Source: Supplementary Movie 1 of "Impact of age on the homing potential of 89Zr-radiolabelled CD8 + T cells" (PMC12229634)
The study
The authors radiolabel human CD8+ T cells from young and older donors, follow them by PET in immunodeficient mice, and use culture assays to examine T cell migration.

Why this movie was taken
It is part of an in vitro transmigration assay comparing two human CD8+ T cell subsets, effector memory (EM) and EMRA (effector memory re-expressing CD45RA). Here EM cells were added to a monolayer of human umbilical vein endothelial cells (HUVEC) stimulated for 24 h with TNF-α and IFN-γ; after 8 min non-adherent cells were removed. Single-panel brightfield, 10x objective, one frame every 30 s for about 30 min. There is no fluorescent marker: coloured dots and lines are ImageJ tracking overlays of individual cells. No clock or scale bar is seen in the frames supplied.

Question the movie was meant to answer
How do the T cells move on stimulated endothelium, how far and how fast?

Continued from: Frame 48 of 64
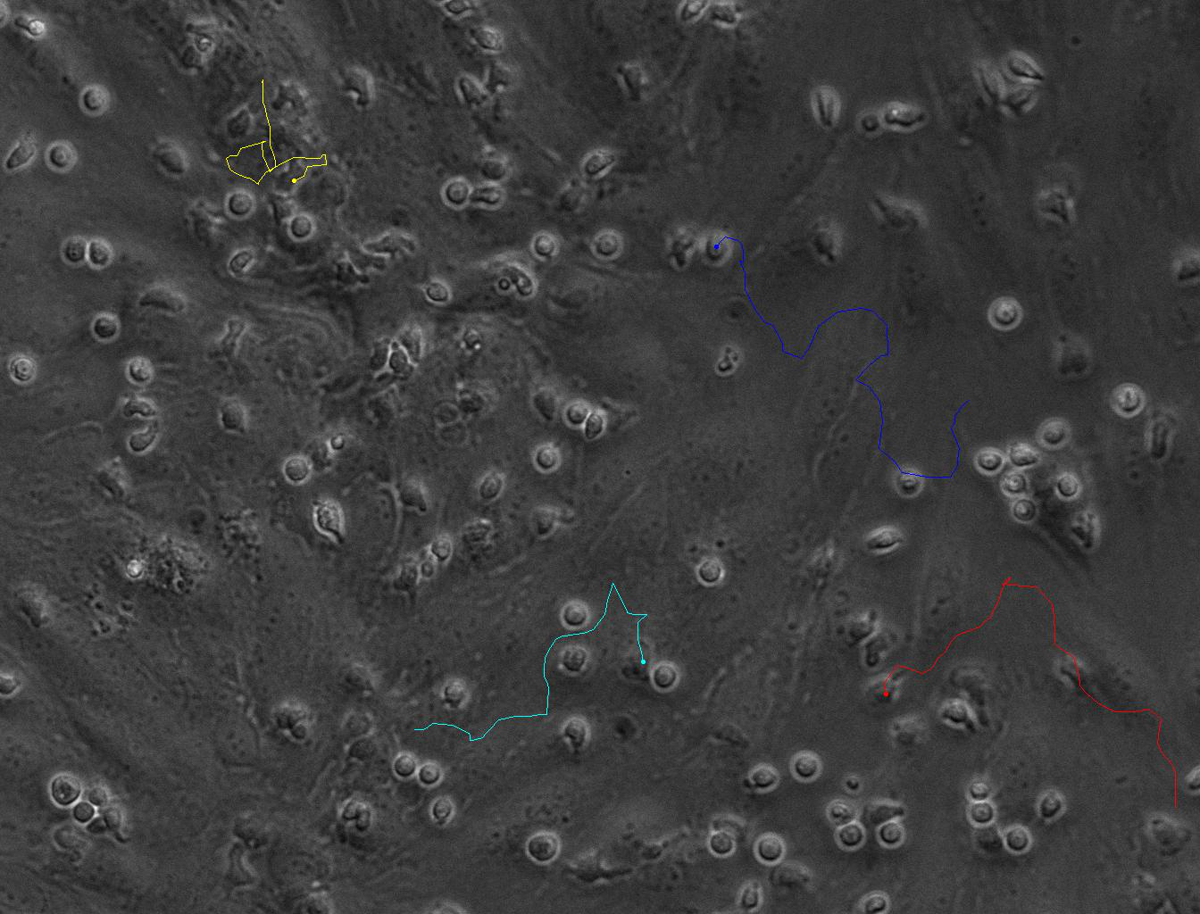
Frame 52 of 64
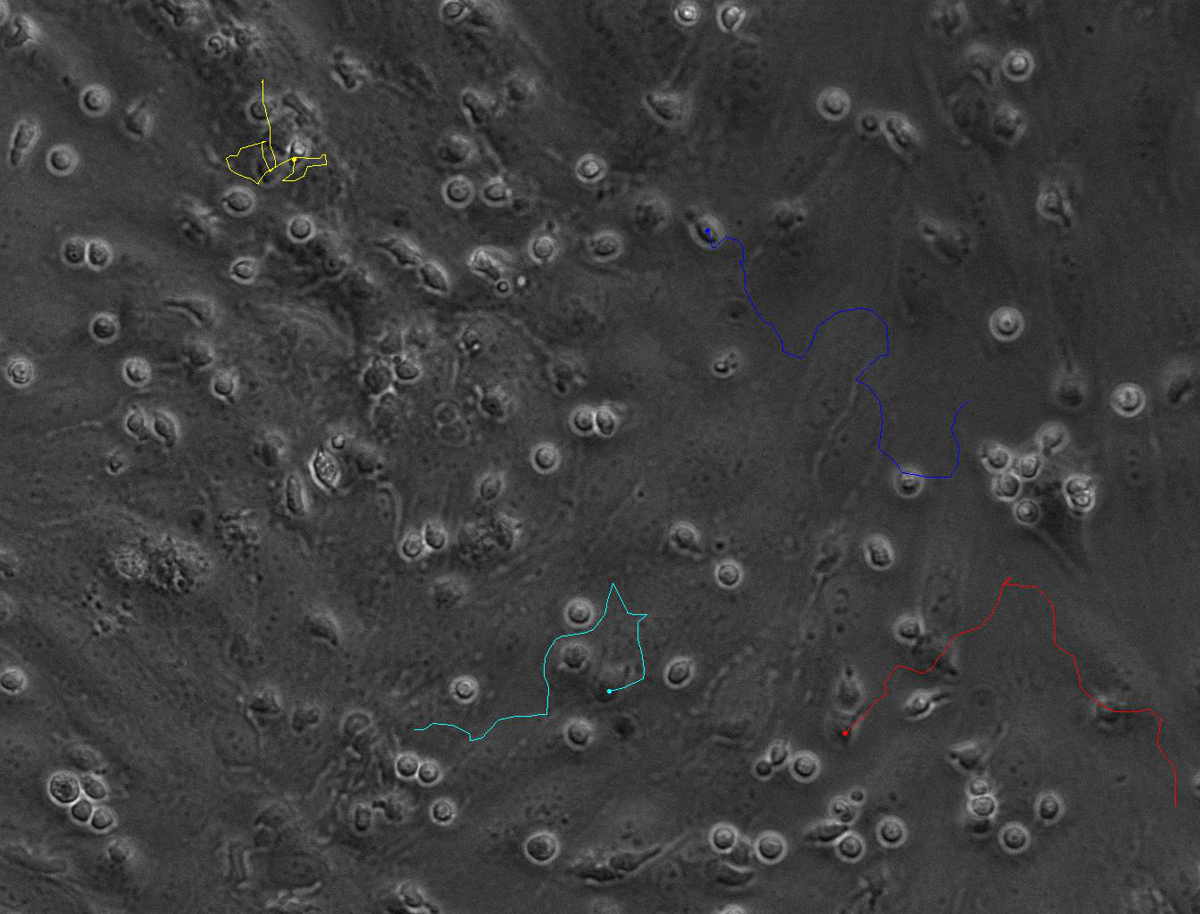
The T cells keep crawling over these two minutes, and how far each one gets again depends on how well it holds its direction. One tracked cell moves nearly two diameters on a steady heading. The faint one that crept up to a round cell turns away and covers more than a diameter, almost without a halo, so it is either tightly spread or under the endothelium. The cell in the crowded patch doubles back across its own path, and the fourth elongates but barely advances.

A round, haloed cell flattens within about a minute, then stays visible as a dark, elongated cell that shifts about a diameter, so this is spreading into motility rather than proven crossing. Beside it, a large, granular-looking cell advances over a diameter and a half with its pointed process behind, alternately rounding and stretching, as expected of myosin contraction working with front protrusion. Elsewhere, a spindle-shaped cell rounds up in place and a dim wedge regains its halo, so spreading remains reversible.

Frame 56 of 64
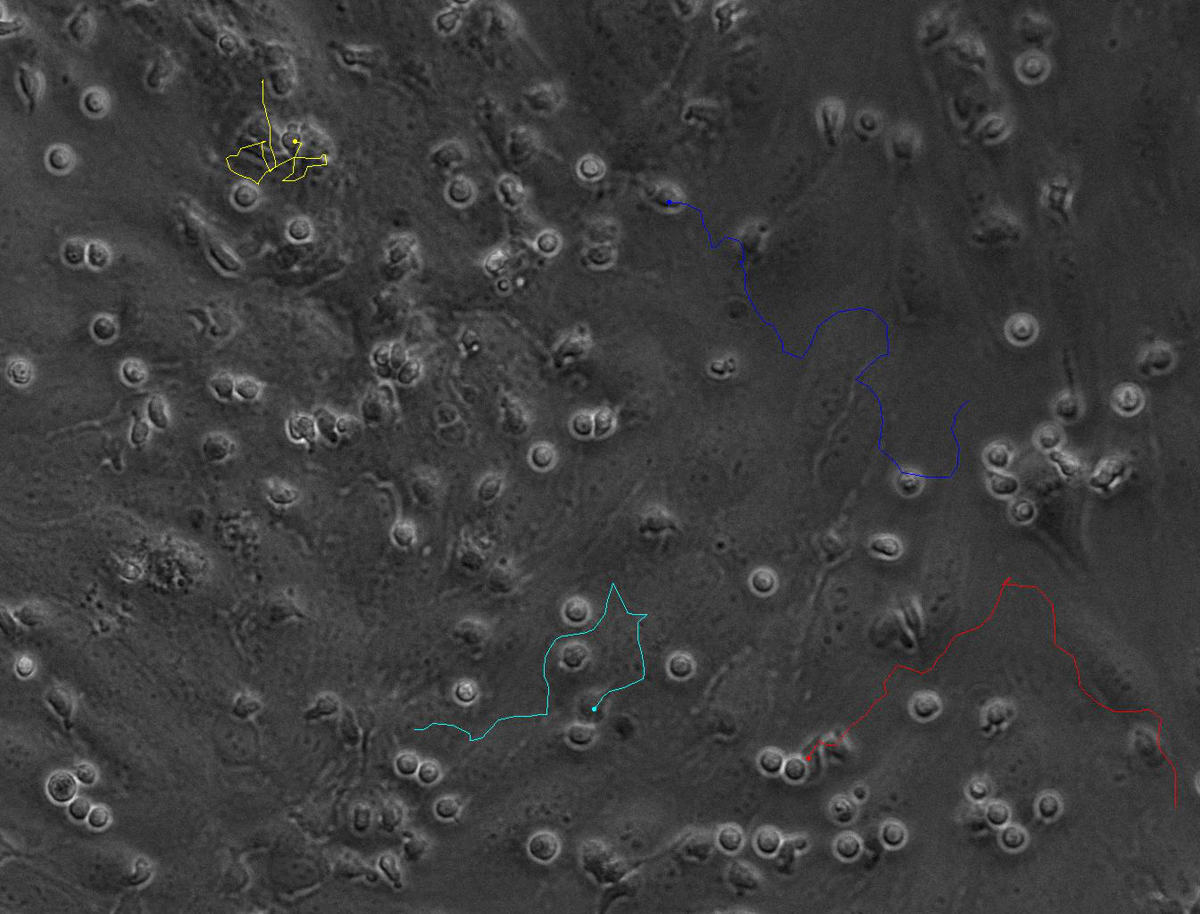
The T cells keep crawling, and several of these journeys now end at another T cell. The tracked cell that held its heading covers nearly two diameters again and stops beside a round pair. Another, which had barely advanced in the previous interval, moves as far on a straight course, so its pause was temporary, while the faint one creeps less than a diameter to the edge of a round cell. The cell in the crowded patch shifts less than a diameter.

Among untracked cells, a dim, broad one travels over a diameter to a haloed cell and partly overlaps it. It may be sliding beneath that cell or under the endothelium; neither is proven. The large granular cell joins two smaller cells, changing outline at each step, while a nearby knot packs into a rosette as one member separates. Another cluster loosens, so contacts still turn over.

One spindle-shaped cell becomes a haloed sphere almost in place, whereas a round cell darkens and elongates beside a dim neighbour. Adhesive spreading and cortical contraction thus still alternate late in the assay.

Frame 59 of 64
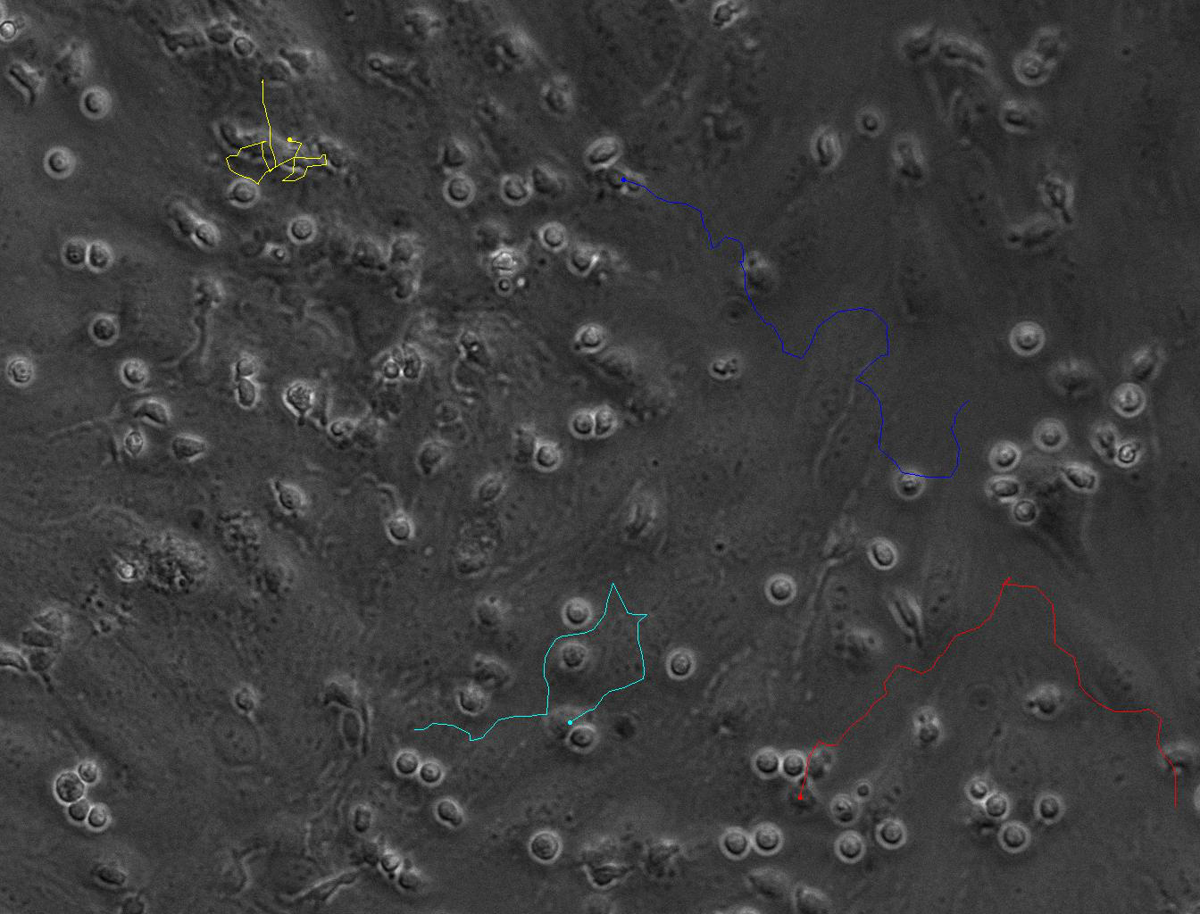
The T cells keep crawling past, around and up to one another, so contact is only a brief stop for some. The tracked cell that had reached a round pair turns and slips past it by about one and a half diameters, mostly in the first minute, and ends dim. The faint one stays put for about a minute, then slides along its round neighbour's edge. A third, now on a straight run, covers about two diameters and draws alongside a haloed cell that was already elongating, so contact is unlikely to have triggered that change. The one in the crowded patch barely moves, although its neighbours spread apart.

An untracked haloed cell with a long process darkens over about a minute and shifts toward that process, so here the process probably leads. Its halo loss fits spreading or early crossing; it stays faintly visible, so neither is proven.

Elsewhere, a dark, irregular cell resolves into a haloed sphere beside a dim, flat shape, probably two cells that had overlapped rather than one half-crossed cell.

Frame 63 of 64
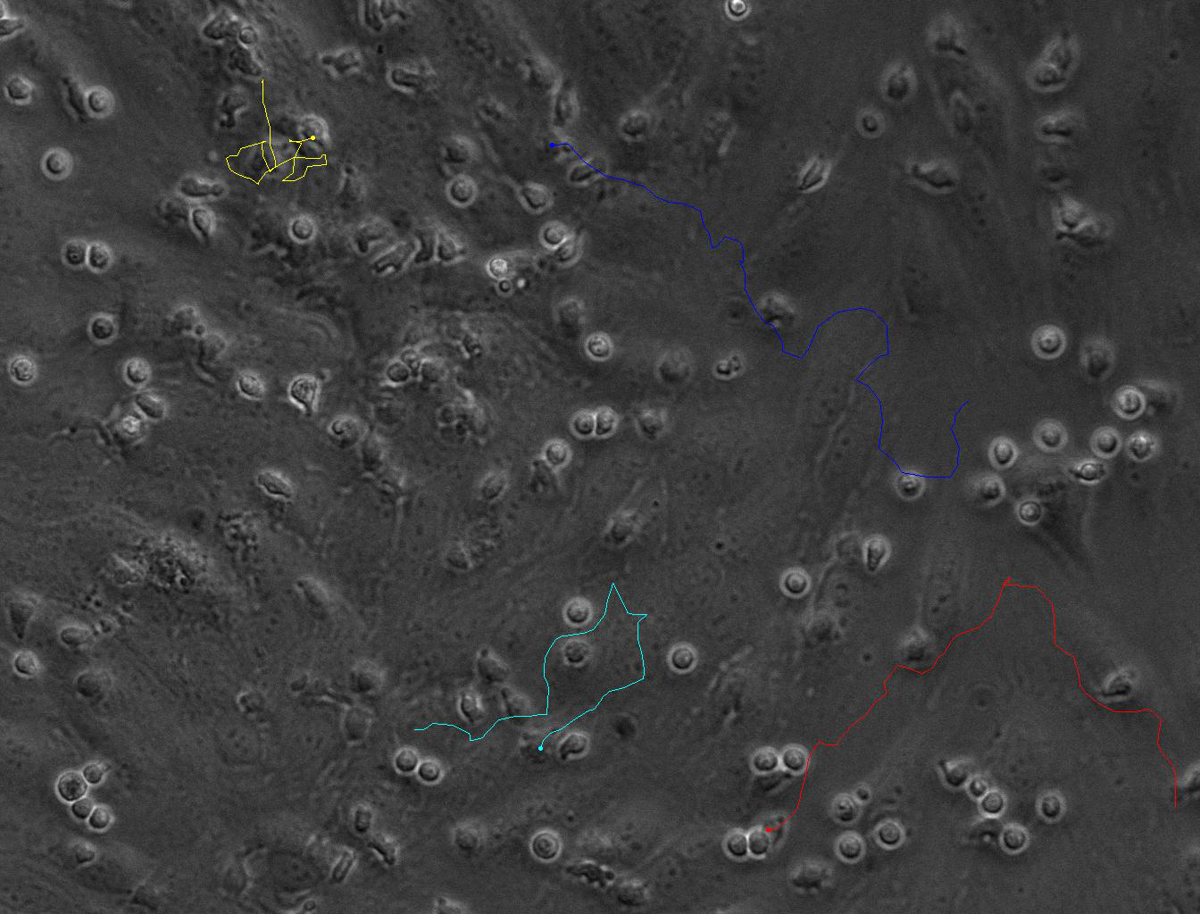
The T cells are still crawling at the end, so this endothelium sustains motility for the whole assay. The tracked cell that reached a haloed neighbour passes it by about three diameters in two minutes and ends dim. Another moves from one round pair to the next. The faint one leaves its round neighbour, which itself elongates, while the cell in the crowded patch shifts less than a diameter. The fastest mover's early path folded into a U, yet it now lies nearly 20 diameters from its start, so early looping does not fix a cell's later persistence.

A round cell holds for a minute, then polarises within 30 s and grows a process. Another small haloed cell, sitting where a thin curved line runs over the endothelium, loses much of its halo over 90 s until a crescent with a flat, faint outline is left. That line was there before the cell arrived, so it is probably an endothelial border rather than a process of the T cell. T cells in other work extend protrusions through such junctions before crossing (PMC5810271), so this is a plausible start of crossing at a border, but the cell is still visible and flattening on top would look similar.

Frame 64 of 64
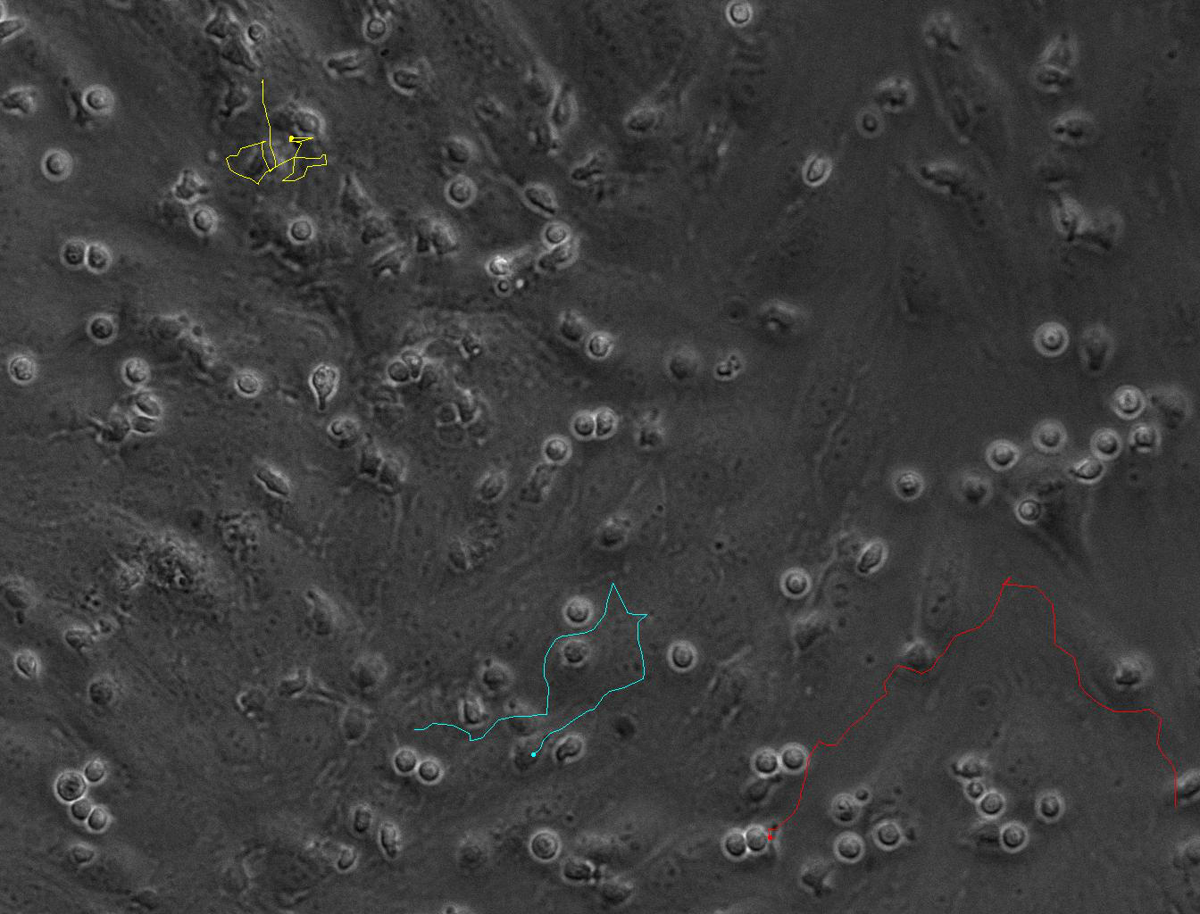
The T cells are still switching between spreading, rounding and crawling in the last 30 s, so the assay ends with motility intact. The tracked cell in the crowded patch backtracks most of a diameter, typical of its poor persistence, while two others creep less than half a diameter. The fastest cell's track is no longer drawn although it was well inside the field, so its loss is not evidence of crossing.

An untracked teardrop cell shifts most of a diameter as its process narrows behind it, as expected of a uropod under myosin contraction. Three haloed cells flatten and dim, while a teardrop cell rounds into a sphere and a spindle regains its halo.

At an assumed diameter of 8 µm, the fastest cell's displacement of nearly 20 diameters by its last tracked position averages about 5 µm per minute, against about 0.6 µm per minute for the crowded-patch cell. Persistence and pausing explain most of that spread, since their crawling speeds differ only about twofold; crossing remains unproven.

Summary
Human effector memory CD8+ T cells use integrin adhesion, front actin assembly and rear contraction to crawl over inflamed endothelium; those mechanisms come from other work. At 0 min they were already a mix of round, haloed cells and flat or wedge-shaped ones. By 2 min polarised cells were crawling in diverging directions, which excludes drift or flow. By 9 min turns, reversals and one U-shaped path were limiting net travel. Tracked cells paused individually, one stopping fully from about 12 to 14.5 min; as a group they slowed around 19–22 min, then regained ground by 23.5 min. Motility lasted to the end (31.5 min).

Cells switched both ways between spread and round, some while still moving, and the number of round cells stayed at roughly 50–60, so these shapes are not one-way steps toward exit. Clusters formed and loosened within minutes. Two cells, at about 13.5–17.5 min and 16–21.5 min, shrank to a point while a thin outline spread beside them, then vanished without leaving. These are the best crossing candidates, but not proof.

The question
The movie answers this partly. T cells crawl by stop-and-go movement with frequent turning. Assuming a round cell is 8 µm wide, tracked path speeds are about 5–8.5 µm per minute in 30 s steps, or 4–7 in 2 min steps, which smooth out jitter in the hand-placed marks. One cell ends nearly 20 diameters (about 155 µm) from its start after about 33 of path, another 16 after 30. A third follows about 23 but ends only 5 away, and the crowded-patch cell ends 2–3 away. Speed varies about twofold, net travel about eightfold. Frames 19, 36 and 48 show how turning builds this difference. In the matching EMRA movie, six tracked cells move at only 2–4 µm per minute on the same 30 s measure and end 2–6 diameters away. Selected cells, one field each, no scale bar and tracks ending early limit the comparison; crossing is unresolved.

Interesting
1. About a quarter of the cells that are round at the start, including a round pair, stay round and almost in place to frame 64 while neighbours crawl. They may lack chemokine response or full integrin activation, or sit on unreceptive endothelium. The immobility is clear, the cause unknown. Adding CXCL10 or staining activated LFA-1 and local ICAM-1 would test this.

2. Many long-travelled tracked cells are dim. A matching assay scores phase-dark cells as below the endothelium (PMC5502317), so some may be crawling there. Against this, one dim cell became a full haloed sphere and then dimmed again, and T cells beneath endothelium elsewhere crawl more slowly than those on top (PMC5810271), while these are fast. The contrast changes are clear; position is a guess. Confocal imaging with labelled T cells and VE-cadherin would separate these.

3. The crowded-patch cell keeps moving yet repeatedly retraces its ground, while others pass neighbours freely. Local chemokine, adhesion molecules or T cell contacts might confine it. With one tracked example among overlapping cells, whose identity is hard to hold, confidence is low. Tracking every cell against local density and an ICAM-1 map, then blocking LFA-1 or CXCR3, would test it.

